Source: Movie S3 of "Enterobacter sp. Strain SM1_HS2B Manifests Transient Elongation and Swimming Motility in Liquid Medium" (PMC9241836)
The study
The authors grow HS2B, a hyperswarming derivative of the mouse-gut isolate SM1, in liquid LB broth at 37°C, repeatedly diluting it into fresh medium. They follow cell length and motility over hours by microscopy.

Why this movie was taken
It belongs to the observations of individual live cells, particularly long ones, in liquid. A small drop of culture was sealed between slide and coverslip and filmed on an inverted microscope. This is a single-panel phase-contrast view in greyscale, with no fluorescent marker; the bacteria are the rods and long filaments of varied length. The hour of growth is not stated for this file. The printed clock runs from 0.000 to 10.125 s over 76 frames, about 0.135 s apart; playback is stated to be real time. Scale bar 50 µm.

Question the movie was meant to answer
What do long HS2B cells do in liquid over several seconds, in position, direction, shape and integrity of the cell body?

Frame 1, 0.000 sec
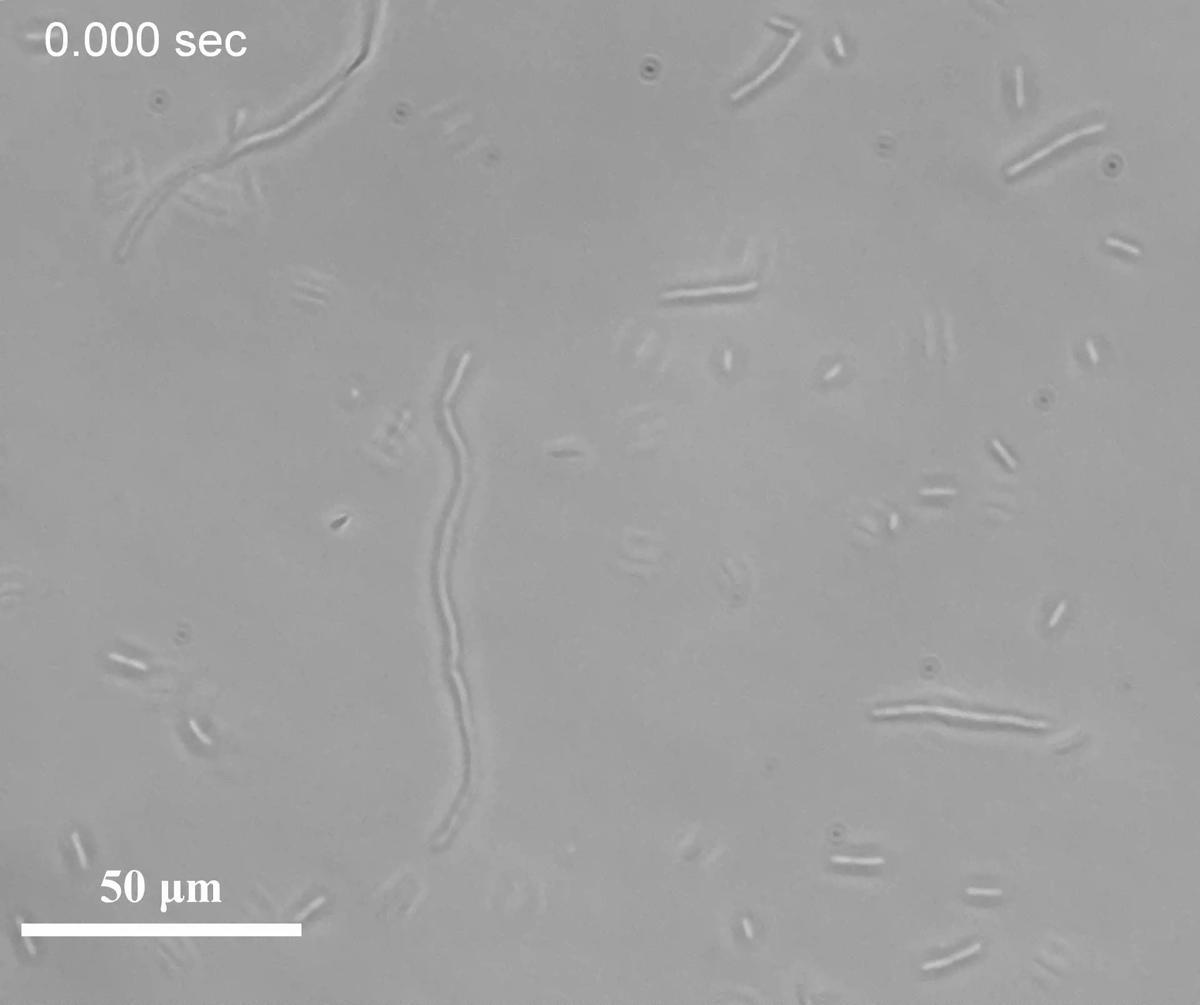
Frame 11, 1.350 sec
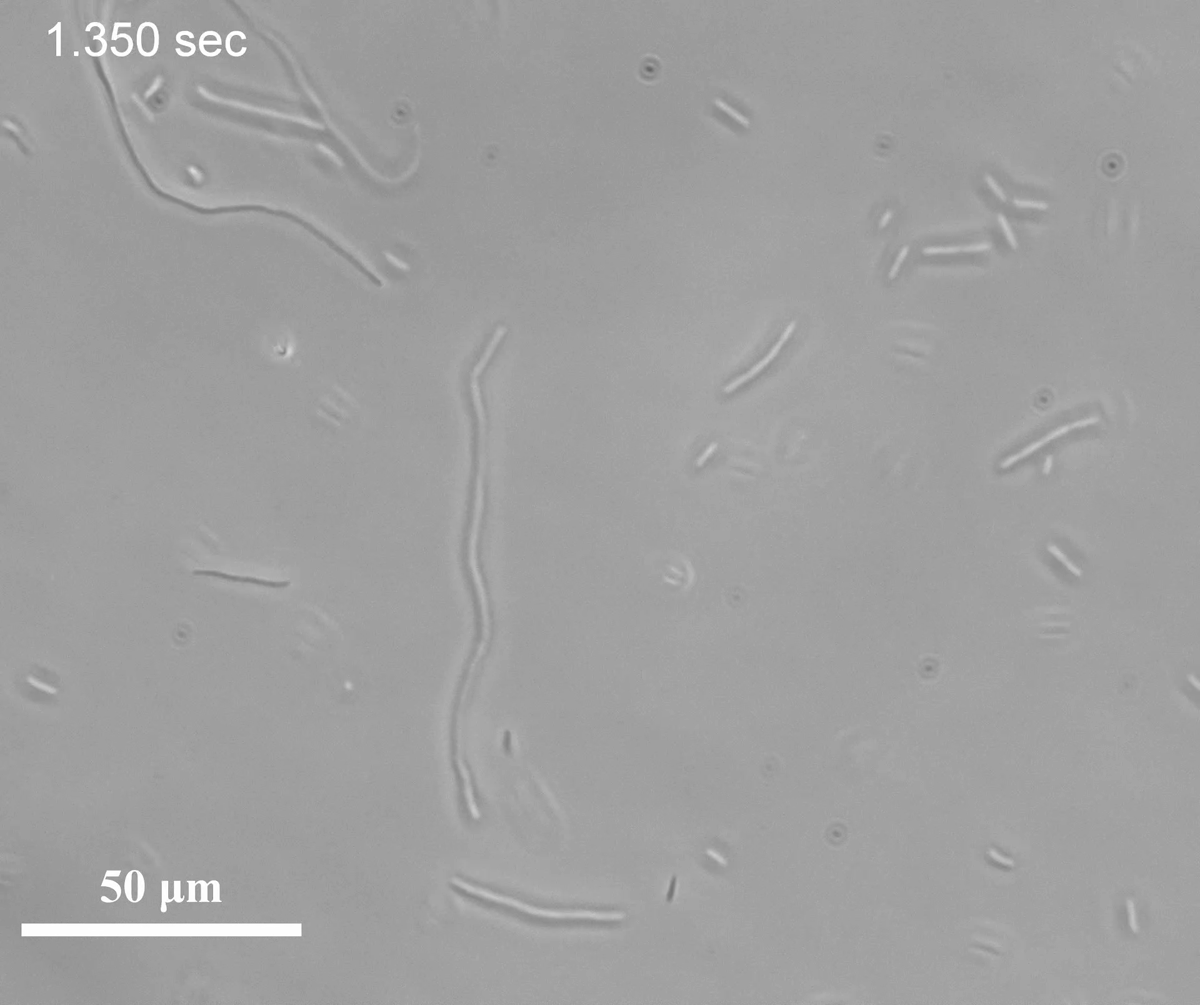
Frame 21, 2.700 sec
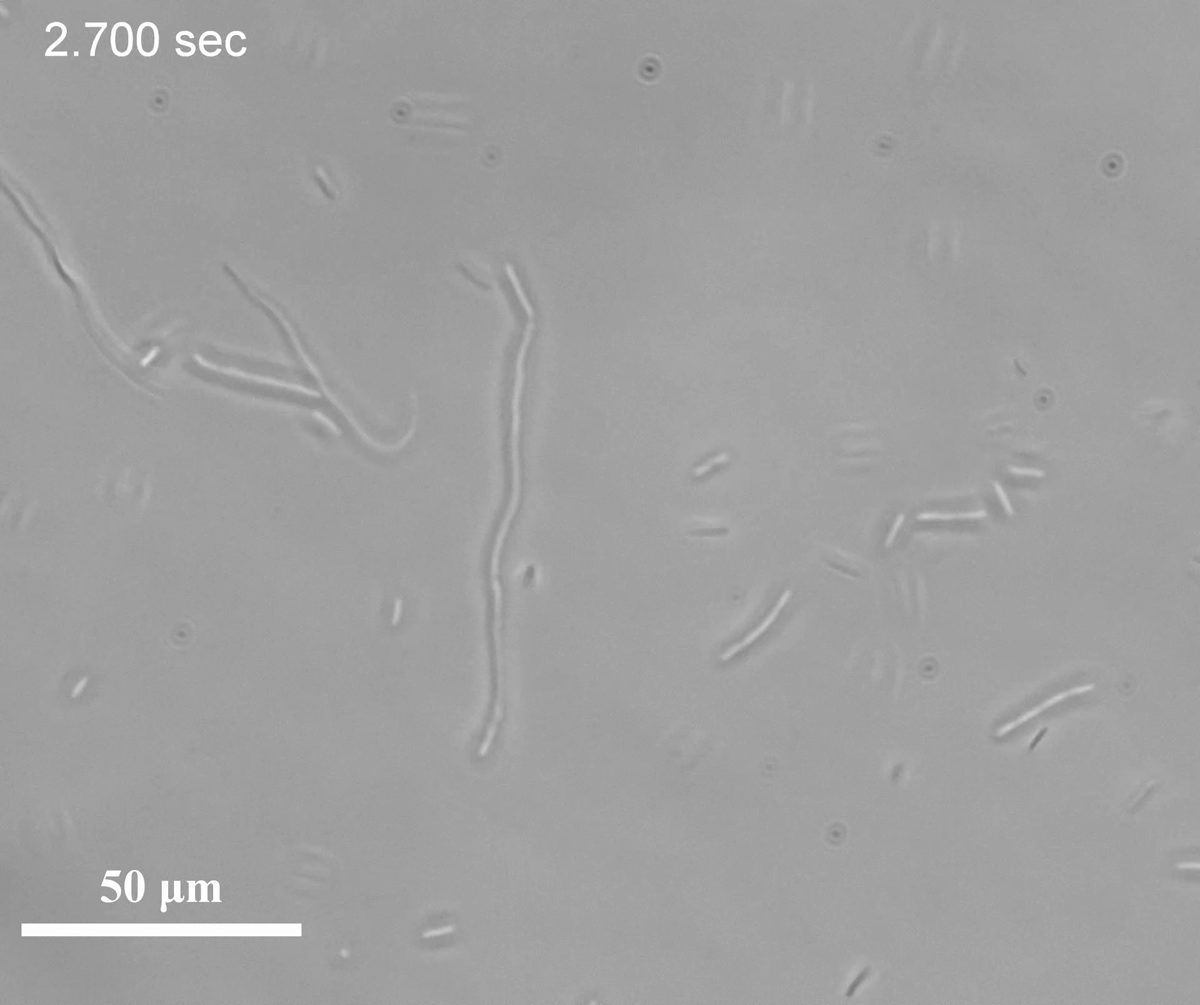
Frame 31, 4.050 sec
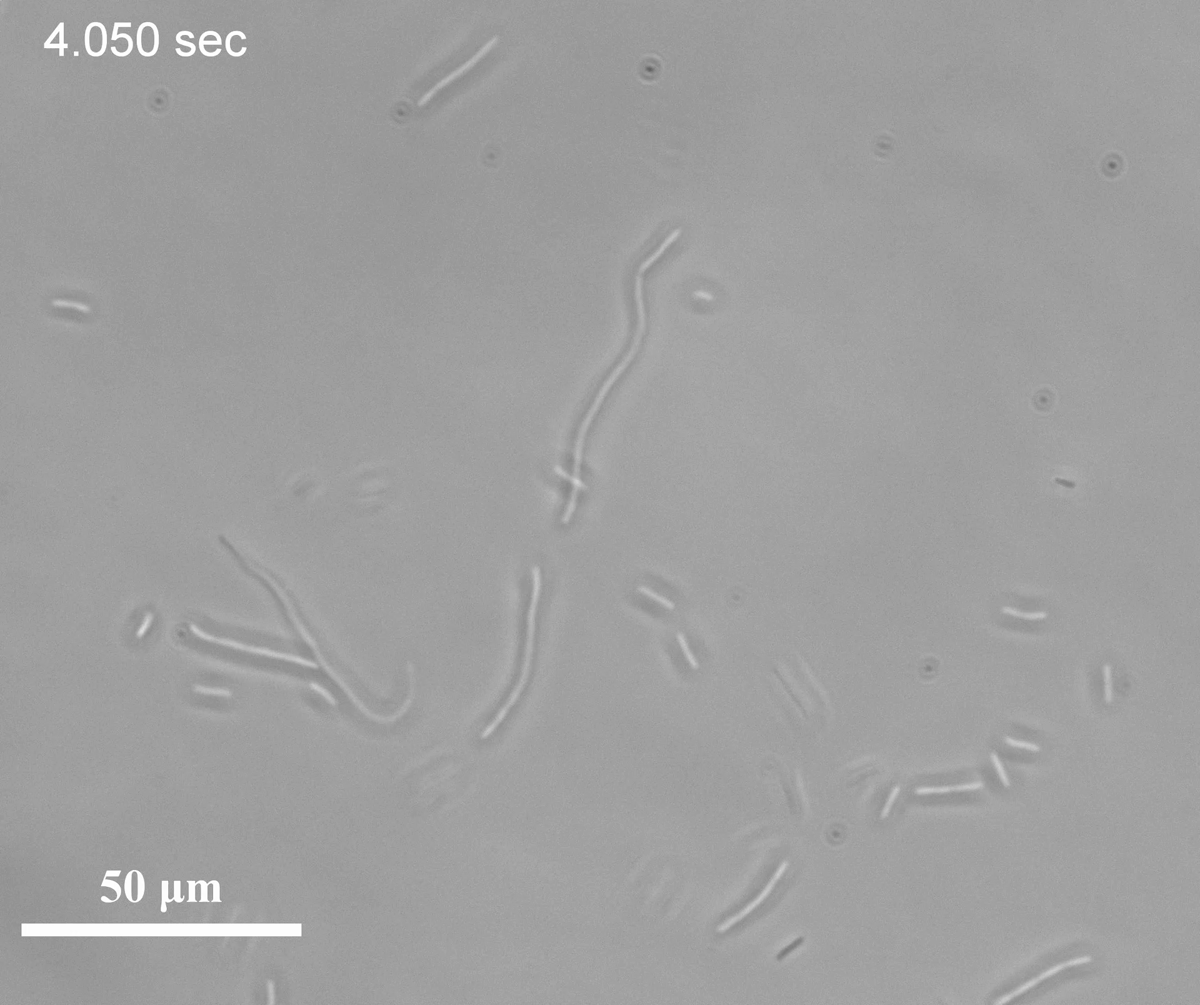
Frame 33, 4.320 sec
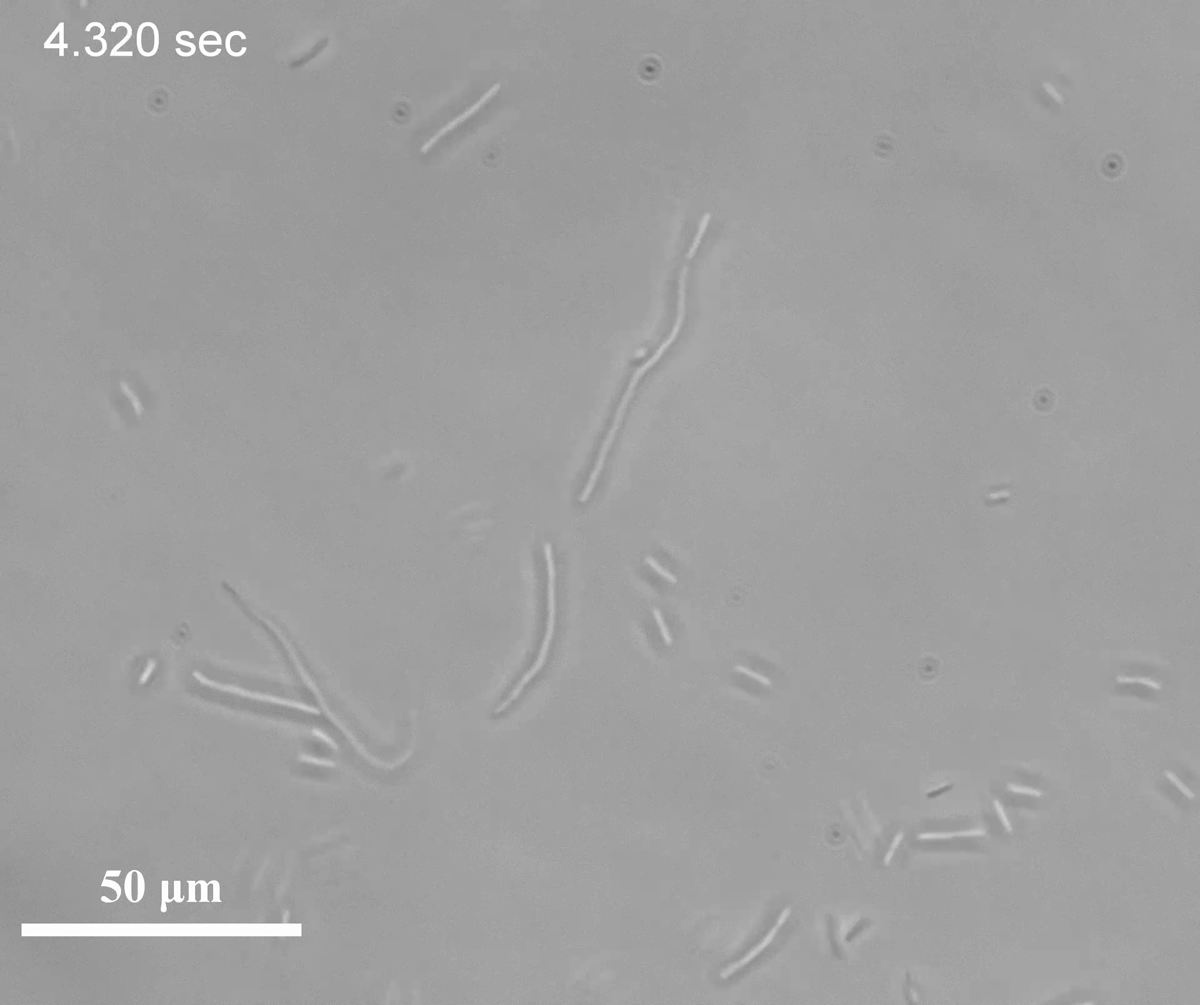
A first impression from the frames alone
Several swimmers on quite different headings all seem to curve in the same clockwise sense. Seen, by eye on the sheets after subtracting passive cells: the follower turns steadily from up-field through rightward to down-field, and the leader turns less in the same sense. The 17-µm cell, moving almost oppositely, bends from slightly downward to slightly upward (frames 1-13). The leftward 31-µm filament and the rightward 62-µm filament bend slightly the same way. The filament of about 23 µm that goes strongly out of focus (frames 43-50) runs nearly straight. Known: counter-rotating body and flagella beside a wall make peritrichous swimmers circle in one sense. Inference: a shared handedness despite different headings is hard to get from random uneven thrust or a uniform current. It suggests that even very long filaments feel wall-induced circling. The notes considered this only for the follower and left it weak.

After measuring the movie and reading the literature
Swimmers curve both ways, not one way
Four of the five long swimming bacteria named by the first reader do curve clockwise, but five other cells in the same film, and long cells in a sister film, curve the opposite way, so no common handedness is shown.

Do these swimmers share a clockwise bend, as expected if one glass wall made them all circle in one sense? The decisive test, sense against distance from each wall, cannot be run: no movie records depth. What can be tested is whether the sense is shared.

The stage is panned, so each path was measured against stuck cells. Four of the five named cells bend clockwise. The follower does so clearly, at 16 and 22 degrees per second in its two resolved stretches with its body axis turning equally, though the stretch between, across a stage jump, is unresolved at 4±4. Its sister, the leader, turns only about 3. The 17-µm cell bends clockwise overall, but mostly around its crossing of the giant filament; before that its curvature is unresolved. The 62-µm filament rests on a hand-picked, wobbling tip. The filament passing the rear is indistinguishable from straight.

The rule fails when the rest of the field is tracked. Of 16 distinct cells in S3, 7 are clockwise beyond two standard errors, 5 counter-clockwise and 4 unresolved. The five are all short, and none was listed by the first reader. Crops confirm the main ones as single cells. Cells #9 and #10, alike in length, heading and defocus, bend oppositely.

One pattern speaks against my reading. All 5 resolved long cells in S3 are clockwise, while the short ones are 2 to 5. That grouping was made after the fact, includes two sisters, one marginal and one hand-tracked cell, and gives about 0.03 one-sided. Movie S1 offers an independent check: among 12 distinct cells, 5 turn counter-clockwise, 6 clockwise and 1 is unresolved, and its resolved long filaments are 4 counter-clockwise and 2 clockwise. So the long cells of these two films, taken together, do not share a sense. S1 could lie at another depth, so a handedness specific to one wall is not excluded. S2 and S4 hold one cell each and cannot test it.

Seen: single filaments can turn one way for seconds. Not tested: why. Since the body rotates many times meanwhile (Fig 6), a fixed crooked shape alone is unlikely to do it; this is inference. Circling beside either glass fits, as do uneven thrust, slow shape change, encounters or shear. A focus proxy could not sort the cells.

Fig 4 shows this movie at division but not path curvature; the text passages and Figs 3, 5 and 6 do not report it either. Wall circling is well known for cells a few µm long. The shared handedness, as stated, is best read as a selection effect.

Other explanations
1. One-wall chiral circling of all in-focus cells (first reader). For: follower, leader, 17-µm and probably 62-µm CW on differing headings; 5 of 5 resolved long cells in S3 CW. Against: 5 CCW cells in S3, and S1 mixed even for long cells. About 0.1; a version limited to the long cells of S3 cannot be excluded without depth.
2. Two-wall circling, sense set by the nearer glass. For: gives both senses in a sealed drop; known physics. Against: no depth; core brightness, a crude focus-side proxy, did not separate the senses and was too noisy to exclude it. About 0.45 as cause of the individual curvature.
3. Cell-specific causes: slow bending, uneven thrust, encounters, course corrections. For: the 17-µm cell's bend falls around its crossing of the giant; follower rate uneven (-16, -4±4, -22); the paper says short cells often change direction. Against: same sign for seconds in the follower and S1 filaments. About 0.35.
4. Stage or fluid drift. Pans subtracted; uniform drift cannot give body-axis rotation matching path rotation. Shear not excluded, as reference cells may be stuck. About 0.1.
5. Tip and body wobble. Limits the 31-, 62- and 23-µm filaments and short tracks, not the follower.

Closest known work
Nearest opened: PMC4438609 (passages): E. coli simulation and review, CW circles at a solid boundary, CCW at a liquid-air interface, curvature depending on body length and slip; same mechanism, bodies of a few µm. It also notes rare hops between walls, more frequent for longer bodies. PMC13078776 (passages): E. coli CW circling on surfaces, peak radius about 10 µm, against about 150 µm for the follower. PMC13754173 (passages): elongated SM3 variants with more persistent tracks; no handedness in the passages read. Not opened: PMC7834020 (abstract), H. pylori motor direction from interaction with bounding surfaces; PMC7940165 (abstract opening), simulated flagella on elongated peritrichous cells.
Left as new: only measured slow curvature, in both senses, of filaments of 30-80 µm, cause untested. No report of wall circling by such filaments was found in the searches, which cover only openly licensed titles and abstracts.

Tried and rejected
Plain phase correlation for stage shift locked onto fixed dust in later frames; replaced by cross-correlation of dust-masked frames and template matching on stuck rods. A fine-threshold tracker returned only five tracks and was discarded; among them one 14-µm track read +5.7±2.1 (CCW). Hand-picked tip of the 62-µm filament at frame 56 was wrong. Core brightness as focus-side proxy was too noisy. Small-cell tracking is incomplete: fast small cells are mostly lost, so counts are not a census. An early setting also gave a CCW 8-µm track, +14.8±7.8, unresolved. Movie S2 tracking was poor.

